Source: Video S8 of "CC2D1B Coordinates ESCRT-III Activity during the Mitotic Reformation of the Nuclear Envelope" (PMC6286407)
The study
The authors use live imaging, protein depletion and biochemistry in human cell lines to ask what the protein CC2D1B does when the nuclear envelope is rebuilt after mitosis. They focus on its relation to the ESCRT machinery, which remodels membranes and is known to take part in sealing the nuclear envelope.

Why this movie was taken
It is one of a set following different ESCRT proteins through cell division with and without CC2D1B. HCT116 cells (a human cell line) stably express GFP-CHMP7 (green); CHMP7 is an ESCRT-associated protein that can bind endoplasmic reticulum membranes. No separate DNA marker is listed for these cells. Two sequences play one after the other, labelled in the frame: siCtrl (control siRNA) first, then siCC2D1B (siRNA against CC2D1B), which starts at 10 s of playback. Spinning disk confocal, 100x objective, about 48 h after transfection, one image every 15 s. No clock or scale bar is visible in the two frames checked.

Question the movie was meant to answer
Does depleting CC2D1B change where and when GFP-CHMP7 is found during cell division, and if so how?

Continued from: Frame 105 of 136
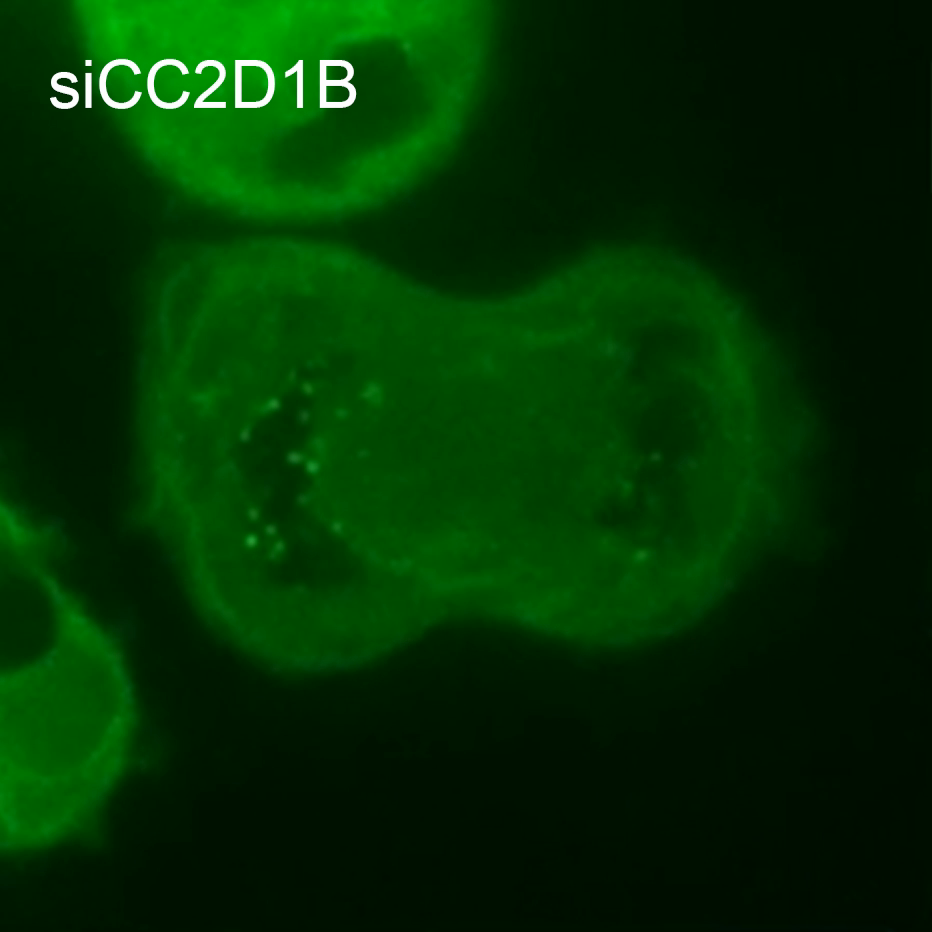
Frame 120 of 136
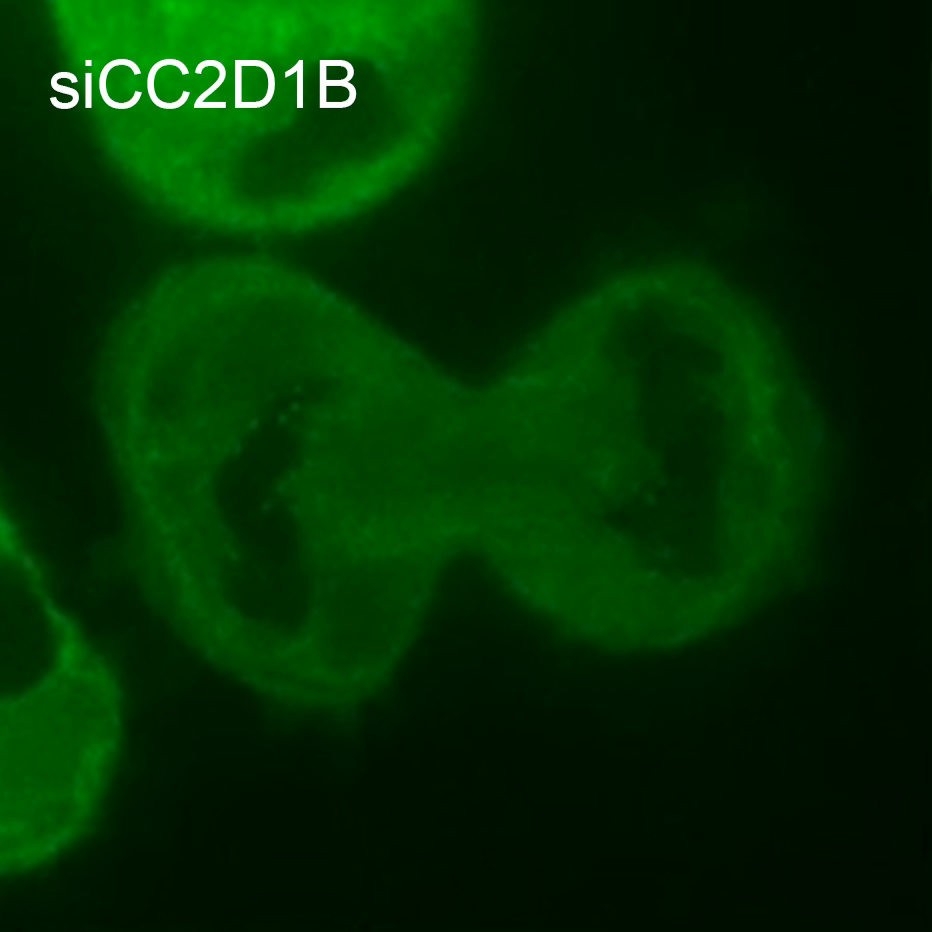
The CC2D1B-depleted cell clears most CHMP7 from both chromatin masses before cleavage finishes. Over nearly four minutes (one acquisition per frame), foci fade along the left-hand mass, leaving faint dots at one end and at its midzone-facing waist, as in the control left-hand daughter. The brightest off-chromatin dot toward the midzone lasts about two minutes before disappearing, so CHMP7 does not accumulate there. The right-hand mass becomes sharper yet regains no strong foci, which weakens focus shift as the reason for their loss.

The GFP-free regions broaden, probably as chromatin decondenses, but they do not become smooth ovals: the left-hand one is bent and the right-hand one notched on its midzone side. Exclusion still cannot show whether the envelope is sealed.

The furrow narrows to roughly half its earlier width but remains open, and has taken longer than the control's. Slow cleavage may therefore contribute to CHMP7 looking early. Recruitment above half its peak lasted about four to five minutes on each mass, close to the control, so depletion appears not to trap CHMP7; probably VPS4 still disassembles these polymers.

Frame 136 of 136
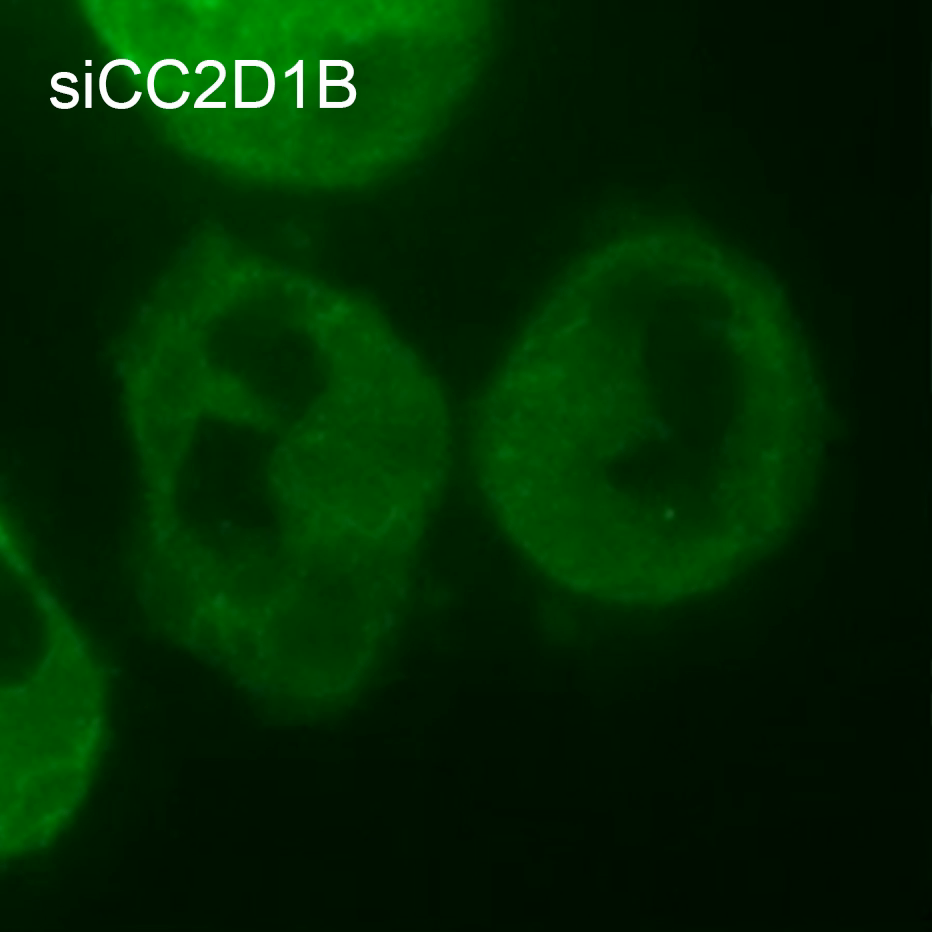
The CC2D1B-depleted cell finishes cleavage with almost no CHMP7 left on chromatin, whereas the control daughters still had foci building toward their peak when they first looked separate. Within about two minutes (one acquisition per frame) the furrow closes in this plane, roughly eight minutes after it began to indent, against about five in the control. The left-hand daughter then flattens unevenly, and its ER becomes more net-like.

Its last foci lie beside a pole-facing cleft and fade as the cleft separates two nuclear lobes, perhaps still joined outside this plane. The right-hand nucleus stays curved and notched. Early ESCRT-III assembly or slow spindle clearance might distort the envelope, yet rotation into focus could reveal existing lobes, and one control nucleus was constricted too.

A single dot by the right-hand nucleus brightens early in the interval and stays for almost three minutes, so a small late assembly can outlast bulk clearance here, as at the control's waist. Overall, depletion seems to advance CHMP7 recruitment relative to cleavage without preventing its release; one cell per condition, with slow furrowing here, cannot establish that.

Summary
As chromosomes separate, ER membranes close around them, and CHMP7 moves from a diffuse and ER pool to sites on the chromatin. There it probably nucleates ESCRT-III to close remaining holes. Times assume one 15 s acquisition per frame, counted from each sequence's start. Chromatin is inferred from GFP exclusion.

The control starts in anaphase without foci. It forms its first foci by about 4 min, with the furrow well formed. CHMP7 reaches half its peak as the daughters separate, at about 6 min, and peaks at 7–8 min. Half is gone by about 10 min and most by 13 min, although the left-hand daughter keeps a bright focus at its waist to the end.

The depleted cell starts round, with chromosome masses about nine-tenths as far apart as the control's. Dots appear at about 4 min before any furrow, and CHMP7 peaks at 7.5–8.5 min as furrowing begins. Half is gone by 9.5 min on one mass and 11 min on the other, with the furrow open, and nearly all by 14.5 min. The furrow closes at about 16.5 min, leaving lobed GFP-excluding regions and one dot.

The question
The movie answers partly. CC2D1B depletion advances CHMP7 recruitment and loss relative to cleavage: foci are abundant before or as the furrow starts (frames 79–96) and decline long before it closes (105–120), whereas control foci peak just after separation (25–32). Measured from sequence start, however, rise, peak and duration nearly match, while furrowing starts later and runs slower, so delayed cleavage explains at least part of the shift. Foci also appear at a smaller chromosome separation than in the control, but spindle elongation may be slow too. The paper's companion CHMP4B and CHMP2A sequences, which mark chromosomes, show the same pattern: foci with an open furrow after depletion, mostly as the furrow closes in controls, and later cleavage in the depleted cells.

Recruitment still targets chromatin, pole-facing side first. Foci ring separate lobes in the depleted cell (96), but dots off the chromatin occur in the control too (23–26), so altered placement is not shown. Bulk release does not require normal CC2D1B levels (105–136). One cell per condition limits all of this.

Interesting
1. CHMP7 foci build on the pole-facing side before the midzone-facing side in both conditions. Elsewhere CHMP7 spreads from the face away from the spindle to the face engaging it, and assembles without microtubules (PMC8324300), so the order may follow membrane arrival rather than microtubule loss. Confidence is moderate, because focus drift could mimic it. Fast volumetric imaging with LEM2, DNA and tubulin markers would test it.

2. The depleted cell ends with a deep cleft between nuclear lobes and a notched sister nucleus. Early ESCRT-III assembly, uncoupled from microtubule removal, might leave fibres that deform the envelope. Confidence is low, because a control daughter was also constricted at its waist. Scoring nuclear shape in 3D with tubulin and DNA markers, and rescuing with siRNA-resistant CC2D1B, would test it.

3. Control sister nuclei clear CHMP7 at different times, and one focus doubles in brightness to a short rod at the constricted waist. A late hole may hold CHMP7 until it closes. The asymmetry is fairly clear, its cause is not. An import reporter with spastin and IST1 imaging would show whether rods mark unsealed sites.

